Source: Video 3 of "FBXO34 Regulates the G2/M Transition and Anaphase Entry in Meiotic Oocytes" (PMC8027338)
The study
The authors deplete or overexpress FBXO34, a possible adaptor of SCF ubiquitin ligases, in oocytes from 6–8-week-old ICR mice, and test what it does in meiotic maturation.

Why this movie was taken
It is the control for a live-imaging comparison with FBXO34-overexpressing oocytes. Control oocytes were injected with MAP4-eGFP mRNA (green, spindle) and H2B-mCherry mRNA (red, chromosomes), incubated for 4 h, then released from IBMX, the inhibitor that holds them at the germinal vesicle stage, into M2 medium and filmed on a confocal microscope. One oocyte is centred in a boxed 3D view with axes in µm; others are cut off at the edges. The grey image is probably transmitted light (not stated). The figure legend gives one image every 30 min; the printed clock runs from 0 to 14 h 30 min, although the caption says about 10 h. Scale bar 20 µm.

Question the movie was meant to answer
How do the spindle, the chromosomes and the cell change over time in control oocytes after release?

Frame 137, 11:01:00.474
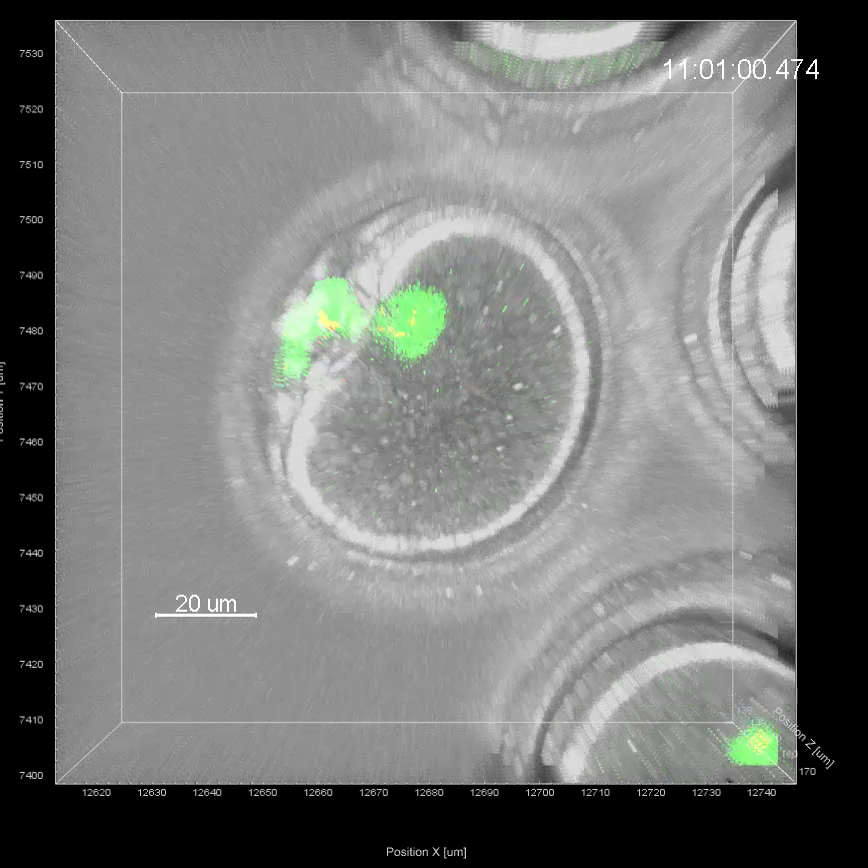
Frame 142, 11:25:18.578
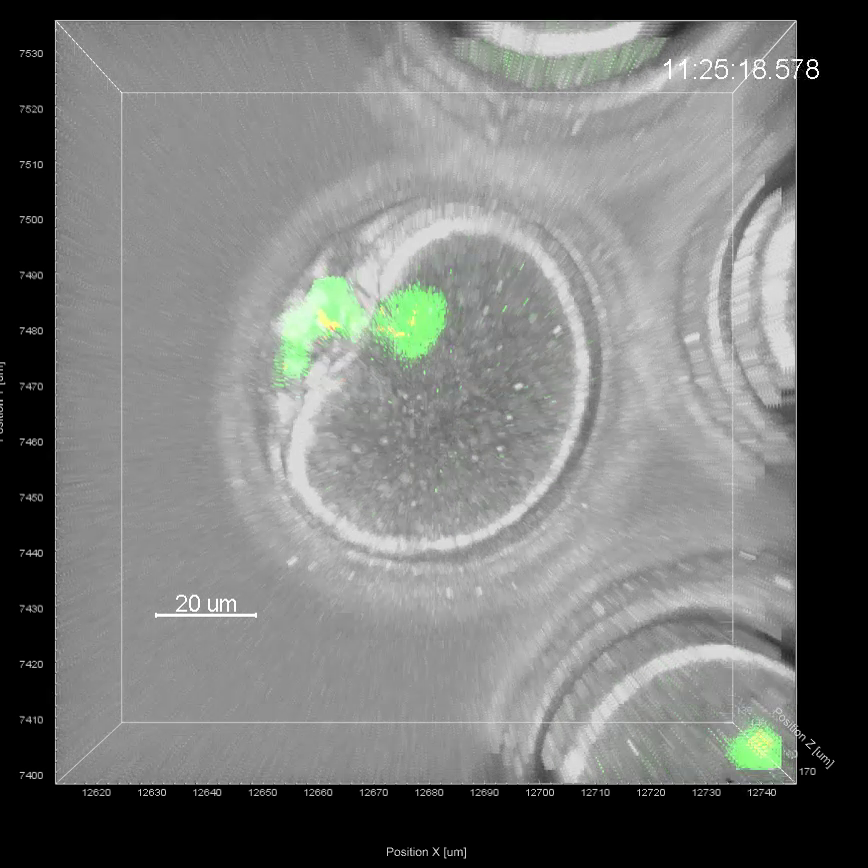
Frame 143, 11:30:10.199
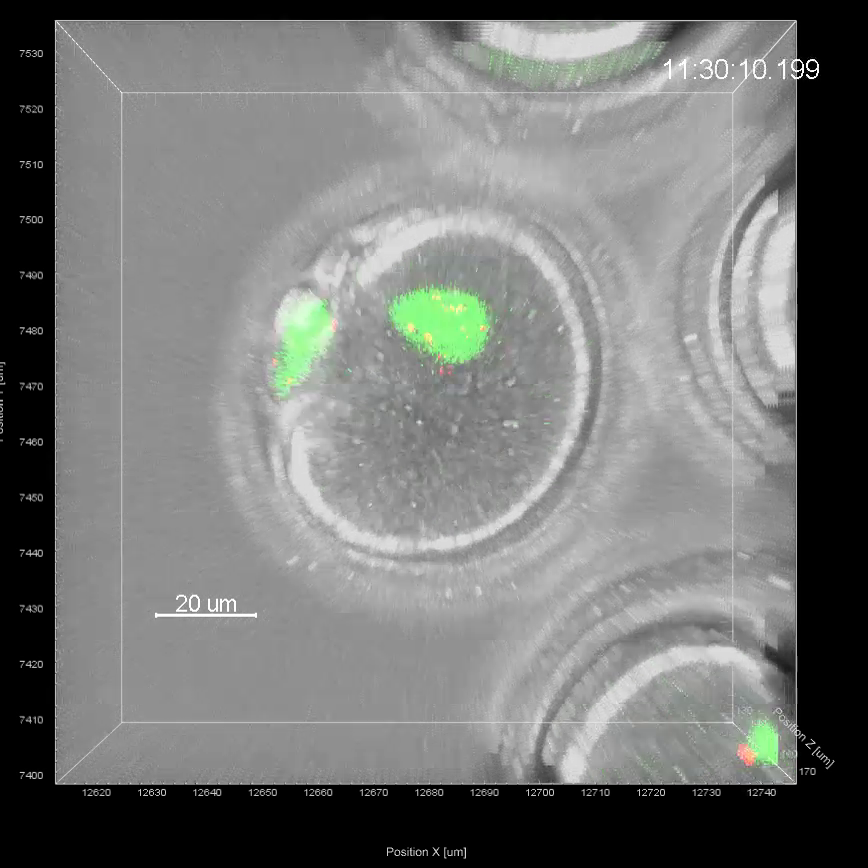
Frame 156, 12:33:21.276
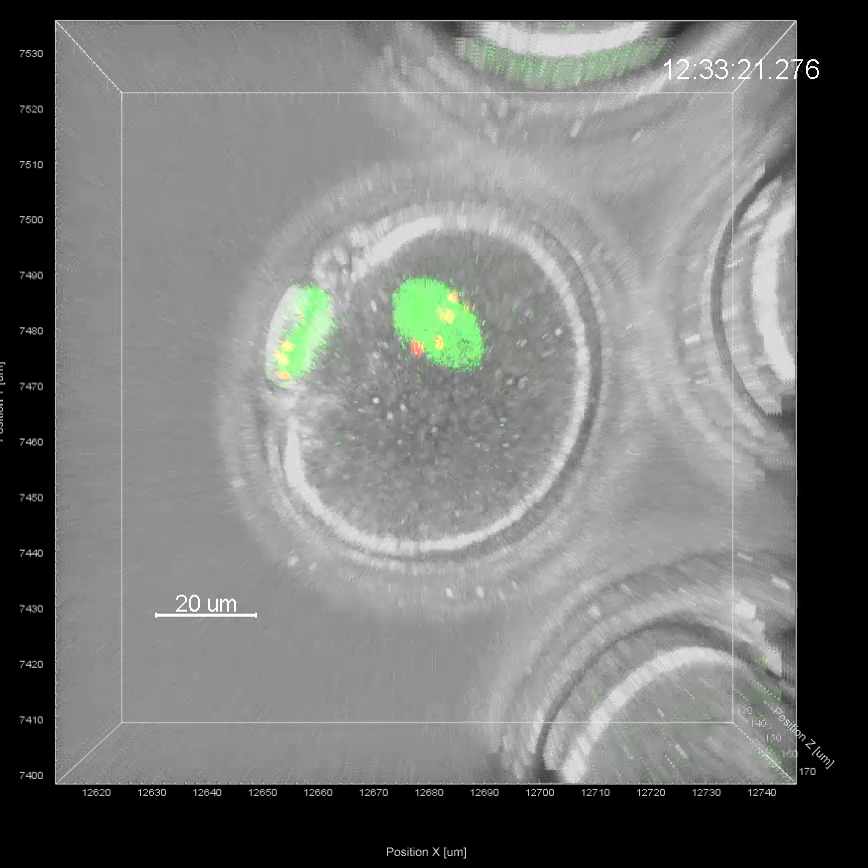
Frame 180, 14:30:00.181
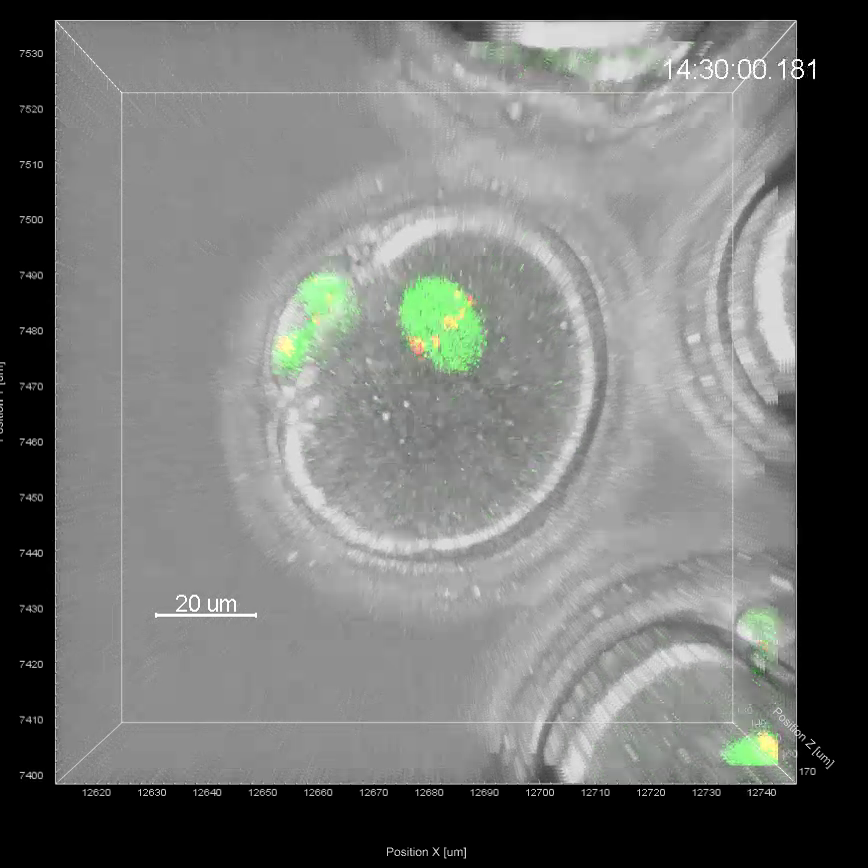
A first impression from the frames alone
The second spindle jumps inward and then stays off the cortex for three hours. Seen: between 11:25 and 11:30 the MAP4 mass moves about 6 µm inward. In the same step the MAP4 link to the polar body disappears and the infolded cortex opens. The spindle then holds nearly the same place to 14:30, roughly 10 µm inside the visible outline. Known: a mouse metaphase II spindle is normally held just under the cortex by actin. Inference: loss of the midzone link may have released a tether and cortical capture may have failed. The spindle may instead lie under cortex above or below the view. In a control cell, a truly displaced spindle would matter for any comparison with overexpression.

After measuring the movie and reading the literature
New egg spindle shifts away from polar body
In one control mouse egg, the spindle that forms after the polar body is cut off shifts about 6 micrometres away from it between two images 30 minutes apart and then stays put for three hours, but the flattened view cannot show whether it has left the egg's edge.

The tests that would decide this finding cannot be run here: the file gives no 3D distance from spindle to membrane, no actin label, and one image every 30 min. What follows concerns one oocyte (1 of 1 that can be scored).

The second spindle does change place as the polar body is cut off, and then holds still. The file contains about 30 real images with repeats between them, so the apparent five-minute jump is the difference between 11:00 and 11:30. In that step the MAP4 centroid moves about 6.3 µm; the other seven steps between 10:00 and 14:30 are 0.2-2.2 µm. Surroundings move less than half a pixel and the zona does not rotate. The green link to the polar body disappears in the same step.

'Inward' is not supported. Relative to one fixed circle, depth goes from 19.3 to 18.6 µm while the position turns about 30° around the cell. Some deepening, about 3 µm, came earlier, between 10:00 and 11:00, while the link was present.

Part of the shift is assembly. At 10:00 the chromosomes already lay on the inner face of the midzone microtubules, and during the step the MAP4 body grew from about 15 to 20.5 µm. A bipolar spindle forming around those chromosomes must move the MAP4 mass away from the polar body. Yet the step is large enough that some true movement, or an undetected turn of the oocyte, is also needed. A released tether is neither shown nor excluded.

From 11:30 to 14:30, in 6 of 6 images, the spindle stays within 2 µm, its near edge 11-12 µm inside the outline. The membrane may lie 2-3 µm further out, which counts against a spindle at the cortex. Against that, the view is a projection of a volume about 40 µm deep, the spindle lies nearly flat in it, and the first spindle also looked 21 µm deep just before it divided normally. The paper's MII image shows chromosomes about 70° from the polar body under an actin cap.

No other movie can test this (0 of 2). Fig. 5A stops at 10 h, and the passages read report no MII spindle position. The nearest opened paper, PMC8448345, describes active cortical holding in arrested MII eggs; only the MI-to-MII path is left as new.

Seen: a sideways shift and a stable hold. Inferred: ordinary assembly in projection, about 60%. True displacement, about 30%. Cause: untested.

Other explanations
1) Truly displaced MII spindle, late or failed cortical capture (about 30%). For: steady projected depth in 6 of 6 images. Against: the MI spindle also entered anaphase with its centroid about 21 µm deep in projection and still made a polar body, so projected depth poorly predicts capture. Untested: z, actin, membrane.

2) Recoil after loss of the midzone link (about 10%, may overlap with 1). For: link loss and the one large step fall in the same interval, and distance from the old neck rises 6.3 µm. Against: order and speed are unknown at 30 min, n=1, and the deepening occurred before the link was lost. Not excluded.

3) Furrow-driven inward flow, as reported for anaphase II. It fits the 3 µm deepening from 10:00 to 11:00. No flow was measured here.

4) Rotation of the oocyte inside the zona. The zona is still, but granule matching is uninformative (r 0.143 at 26°, 0.141 at 0°). A 30° turn is close to the angular shift seen, so this is not excluded.

5) Stage or focus jump. Excluded in x-y for this step; z focus was not tested. A large change of view does occur at frames 113-125.

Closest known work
Nearest: PMC8448345 (passages read): the metaphase II mouse spindle is actively held off-centre and parallel to the cortex, and in anaphase II the furrow reverses streaming. Same: MAP4/H2B imaging and the same positioning question. Different: it starts from arrested MII eggs. Left as new: the spindle's path during the MI-to-MII step, here in one cell and in projection.

PMC4418673 (passages read): a bipolar MII spindle reassembles rapidly after polar body extrusion; position is not given in those passages.

PMC6168559 (passages read) and PMC7341875 (passages read): outward spindle movement after anaphase I onset; the passages read do not follow the MII spindle.

PMC3072972 (abstract only): Arp2/3 cap above the spindle; a lead only.

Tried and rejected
Granule rotation matching gave no usable peak. Chromosome position at 11:00 is not used: only 55 px were detected because the green display is near saturation. Volume-edge and green-noise extents did not give the spindle's z position. The circle fit at frame 124 is unreliable (radius 25 µm). The left edge of MAP4 up to 11:00 depends on my cut at x=368. My first statement that depth was exactly unchanged (18.9 and 18.9 µm) used a separate circle for each image; with one fixed circle it is 19.3 to 18.6 µm, and a grid of centres gives -2.0 to +0.9 µm.

